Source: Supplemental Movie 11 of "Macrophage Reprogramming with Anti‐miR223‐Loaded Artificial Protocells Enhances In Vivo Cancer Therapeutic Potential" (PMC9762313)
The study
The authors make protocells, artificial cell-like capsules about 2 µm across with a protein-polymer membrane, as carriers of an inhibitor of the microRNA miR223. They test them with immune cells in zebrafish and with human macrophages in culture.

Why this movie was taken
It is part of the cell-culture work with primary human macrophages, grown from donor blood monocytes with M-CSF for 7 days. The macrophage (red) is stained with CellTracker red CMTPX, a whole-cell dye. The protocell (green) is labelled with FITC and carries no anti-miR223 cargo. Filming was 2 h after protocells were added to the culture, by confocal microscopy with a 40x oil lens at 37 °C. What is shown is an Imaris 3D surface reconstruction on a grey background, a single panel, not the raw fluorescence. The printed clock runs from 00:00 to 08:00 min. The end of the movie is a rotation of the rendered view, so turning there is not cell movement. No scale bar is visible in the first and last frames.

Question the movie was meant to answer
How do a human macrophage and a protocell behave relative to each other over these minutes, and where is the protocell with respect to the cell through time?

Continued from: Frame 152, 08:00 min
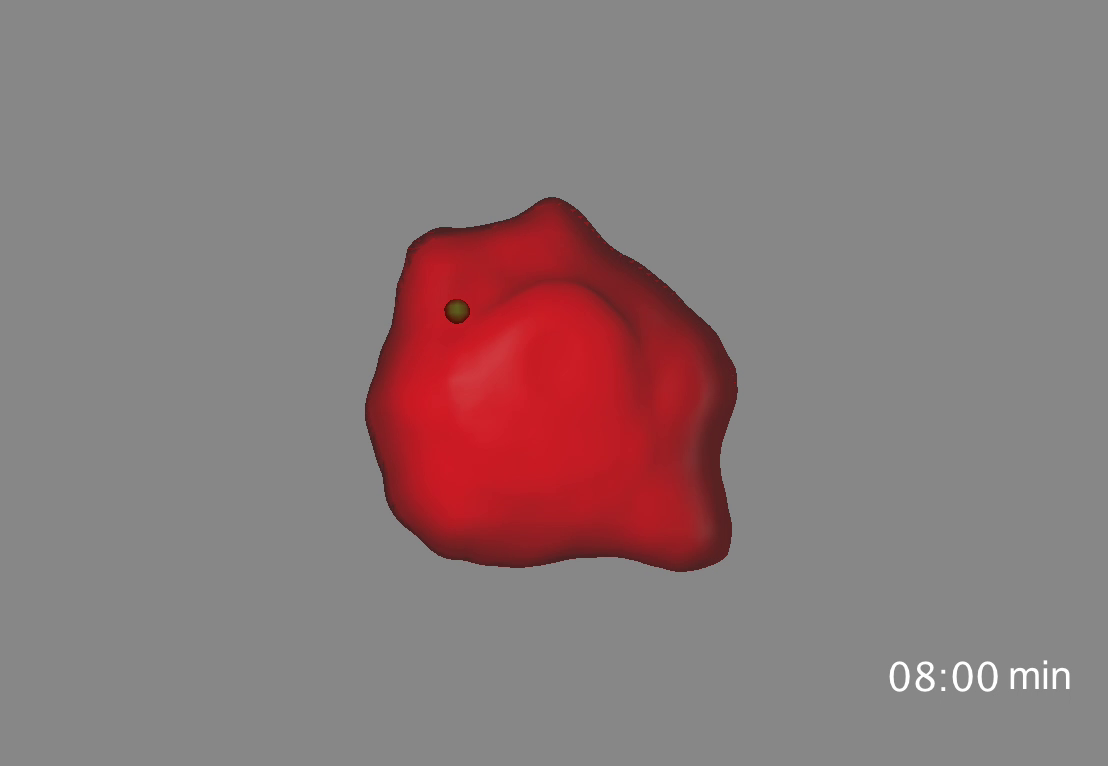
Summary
Macrophages take up particles by binding them with surface receptors, raising an actin-driven cup around them, and closing it into a phagosome. From 00:00 this macrophage, sampled every 30 s, continually remodels its edge, withdrawing its pointed process by 01:00, extending another by 01:30, and drawing that in by 04:00. Its thick centre moves little, so it reshapes more than it migrates. The FITC protocell appears at 02:00, lies free at 02:30, and reaches the flank by 03:30, probably by diffusion or flow. At 04:00 it partly overlaps the margin, probably behind it, and at 04:30 it sits on a corner of membrane. Cell surface covers about a third of it at 05:00, two-thirds at 05:30 and all of it by 06:30, when it lies farther in. It then stays near the periphery beside the central mound until 08:00, while the edge keeps changing. The closing views are one moment, turned, and they keep the protocell inside the cell's outline and under its surface from every angle. Other FITC bodies remain outside. Actin, phagosome membrane and acidity were not labelled.

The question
The movie answers strongly for position. The protocell goes from separate (02:30) to touching (03:30–04:30), partly covered (05:00–06:00) and fully within the outline (06:30–08:00), while the macrophage reshapes around it. Three things place it inside. The exposed cap ends in a line within the cell's outline while the protocell is being covered, so it passes into the cell. Side-on views at 08:00 put it near mid-profile, away from both faces. And the mirrored outline shows that we also see the cell from behind: from front, back and sides the FITC is dimmed by about half, as through one cell surface, whereas a free body passing behind the cell is dimmed to about a quarter. Adhesion to the top or underside is therefore unlikely and internalisation most likely. A smoothed surface cannot show a sealed phagosome, and one macrophage cannot show how typical this is.

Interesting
1. The protocell sits at the tip of a membrane corner at 04:30 and 05:00, then is covered and moved inward by 06:30. Receptor binding may precede a separate actin–myosin step; in other macrophages, taking up antibody-coated targets, Arp2/3 drives force throughout engulfment and myosin II acts mainly in cup closure (PMC8585483). A zebrafish macrophage in Movie 3 of the same study also takes in a protocell at a pointed corner that then rounds off, so this may be a common route. I am moderately confident in the sequence, to within 30 s, less so in the mechanism. Test with LifeAct and a membrane marker, with and without Arp2/3 or myosin II inhibitors, in many cells, filmed faster.

2. The macrophage draws in its long process around the time of contact. It might be reallocating membrane or actin to the uptake site, but earlier retraction without contact makes coincidence likely. Compare retraction rates around contacts with rates in cells without protocells, measuring membrane tension.

3. The covered protocell stays peripheral for at least 90 s, and its rendered diameter drops by about a quarter between 07:30 and 08:00. This could be a young phagosome before inward transport; in other macrophages 2 µm phagosomes often pause (PMC5719076). Early acid quenching of FITC is possible, but the protocell was drawn just as small at 03:30 while still outside, so thresholding or depth is the likelier cause. I am fairly sure of its position, unsure of quenching. Test with raw intensities, pH-insensitive plus pH-sensitive dyes, Rab5 and LAMP1 markers, bafilomycin, and longer filming.

